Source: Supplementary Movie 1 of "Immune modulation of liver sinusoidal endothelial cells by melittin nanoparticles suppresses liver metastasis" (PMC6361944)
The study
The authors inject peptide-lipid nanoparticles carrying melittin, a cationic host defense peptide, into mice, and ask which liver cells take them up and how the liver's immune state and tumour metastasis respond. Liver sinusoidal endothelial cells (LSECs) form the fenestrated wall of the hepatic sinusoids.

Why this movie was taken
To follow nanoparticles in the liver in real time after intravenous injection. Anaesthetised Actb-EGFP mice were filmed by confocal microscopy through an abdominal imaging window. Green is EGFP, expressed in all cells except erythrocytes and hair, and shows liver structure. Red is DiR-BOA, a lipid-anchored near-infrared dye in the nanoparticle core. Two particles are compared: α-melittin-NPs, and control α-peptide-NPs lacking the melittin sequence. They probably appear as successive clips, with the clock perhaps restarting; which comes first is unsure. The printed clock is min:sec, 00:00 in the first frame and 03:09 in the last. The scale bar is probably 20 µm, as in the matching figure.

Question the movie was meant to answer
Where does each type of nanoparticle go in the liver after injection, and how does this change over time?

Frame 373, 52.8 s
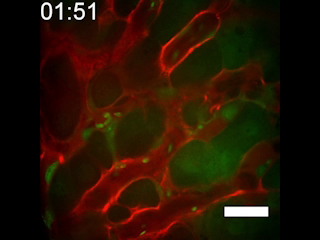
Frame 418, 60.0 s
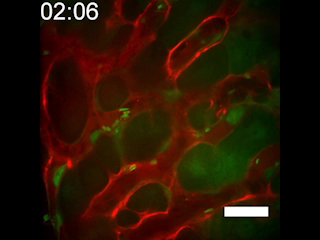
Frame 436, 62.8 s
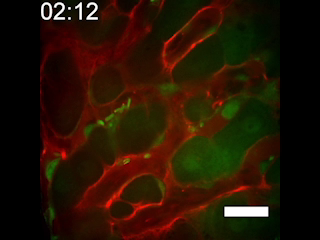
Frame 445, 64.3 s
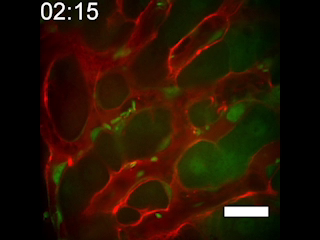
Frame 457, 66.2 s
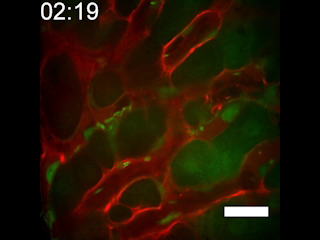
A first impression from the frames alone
Two platelet arrest sites lie at opposite ends of one EGFP-positive structure crossing the hepatocyte plate. Seen: a faint EGFP-positive line runs between two hepatocytes at 01:51. By 02:50 to 03:09 it is a bright column, reaching from the probable platelet chain beside the spindle-shaped cell to the bodies held on the wide sinusoid's wall. The notes treat these arrests as separate sites. Known: Kupffer cells can hold platelets by adhesion, and stellate or Kupffer cells can extend processes between hepatocytes. Inference: one trans-plate cell, or a short connecting sinusoid, may offer a sticky surface to both blood channels, so arrest would be set by that cell rather than by LSECs in general. The column brightens as the focal plane drifts, so growth is not shown, only the alignment.

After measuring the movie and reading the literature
Platelet-like bodies stick at both column ends
In one field of one living mouse liver, four of eight small platelet-like bodies that stuck to vessel walls lay at the two ends of one fluorescent column crossing a row of liver cells, but four did not, and a wider test did not show that such structures decide where bodies stick.

What cannot be tested comes first. Nothing is labelled as platelet, Kupffer cell or stellate cell, there is no z-stack, and there is one field. The one broader test available did not support a rule that such structures place arrests.

What is seen is solid. Two blood channels run either side of a plate of hepatocytes. A continuous green ridge about 19 µm long and 3 µm wide runs from a ruffled cell on the upper channel, present before the dye, to a flare on the lower channel's wall. It is visible from about 00:50. Its late brightening is not growth: it brightens when in-plane cells dim (rho -0.94 for the upper half, -0.79 for the lower, -0.89 for the foot; shifted controls at most 0.23), as expected when breathing moves the tissue through focus.

Small EGFP-positive bodies stop in both channels. Four of eight listed lie within 5 µm of a column end, against 3.5% of scored wall. At the foot, the flare was visible at about 52-55 s and already had the deep signature at 46-76 s (-0.83); a body began to stop beside it at about 80 s and settled by about 92 s.

Against a causal reading: the other four bodies lie elsewhere; one, on the same lower wall, has no column; and the column was chosen because arrests were seen there. Counting all deep green structures the same way gave eleven, of which two, the largest, have a listed arrest nearby. Four of eight bodies lie within 5 µm of any of them, against 24% of wall (about 0.10), and 2 of 8 within 2 µm against 11% (about 0.2). The foot body does not share the column's depth changes (-0.19), and depth signatures of the other bodies vary from -0.84 to +0.83. Two shorter-lived clusters left out of the eight lie near small deep structures, so the total depends on the list.

The column could be one cell, two touching cells, or a cell inside a short connecting sinusoid. The head does not follow the column's depth signal. Red along the column exceeds green bleed-through, but an ordinary hepatocyte border has a similar red ridge.

The source paper treats only LSEC labelling; Fig. 1a shows the field unmarked, and Supplementary Figs 1, 2 and 9 add nothing. The nearest opened paper, PMC10485603, already has Kupffer cells reaching into the space of Disse and platelets aggregating on them. What is left as new is one unlabelled example of a column that may serve two channels. It is an anatomical lead, not a mechanism.

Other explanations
(1) Chance alignment, arrest set by flow, junctions or injured endothelium. For: post hoc choice, 4 of 8 bodies elsewhere, wider test weak. Against: two bodies' worth of opposite-end coincidence and the order at the foot. About 0.5.
(2) Two touching cells, not one. For: head does not follow the column's depth signal, though a tall cell or adherent bodies could do that. About 0.35.
(3) Short connecting sinusoid holding a cell. For: column red is 6-13 units above flanks, green bleed only 1-3; late red rims 38/35/38. Against: an ordinary hepatocyte border without green has a like ridge (50 v 41-43); rims are within chroma-compression effects. About 0.35; compatible with (1) and (2).
(4) Growth or recruitment towards the particles. Against: brightness is inverse to in-plane cells from second to second. Below 0.05.
(5) Display or registration artefact. Against: seen in raw frames. Below 0.03.
These are not mutually exclusive.

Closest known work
Nearest: PMC10485603 (opened): Kupffer cells sit in sinusoids and reach into the space of Disse; captured bacteria cause platelet aggregation on Kupffer cells via GPIb/GPIIb and vWF. Same: a sinusoidal cell that reaches the parenchyma and holds platelets. Left as new: only the possibility of one cell reaching two sinusoids with bodies held at both ends, n = 1, unlabelled.
PMC7527534 (opened): platelets dock on Kupffer cells; staphylococcal alpha-toxin may start nucleation there. Differs: infection.
PMC8564511 (opened): desialylated platelets associate with Kupffer cells, not hepatocytes or sinusoidal endothelium. Differs: clearance, fixed sections.
PMC9525399 (abstract opening only): elongated Kupffer cells with moving protrusions in vivo.

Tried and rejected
First wall mask leaked into hepatocytes, discarded. Red in the column as proof of a vessel: dropped. Depth signature of arrested bodies: inconsistent (foot body -0.19, wall -0.04, u1 -0.41, u2 +0.25, u3 -0.46, u4 +0.83, right -0.84). Pre-arrest depth signature as a predictor of arrest sites: foot -0.83, wall -0.41, u3 +0.58, u4 -0.64, with 11% of wall below -0.6: no rule. The earlier 4-site binomial (0.002-0.039 by radius) is kept only as description: its count of 2 was set by hand, and the column was chosen after the fact. Two shorter-lived clusters, (45,174) in 4 windows and (97,88) in 1, were left out of the eight; both lie about 10 px or less from small deep structures, and persistent bodies at the frame edge, such as (161,269), were outside the mask. The choice of eight therefore matters.

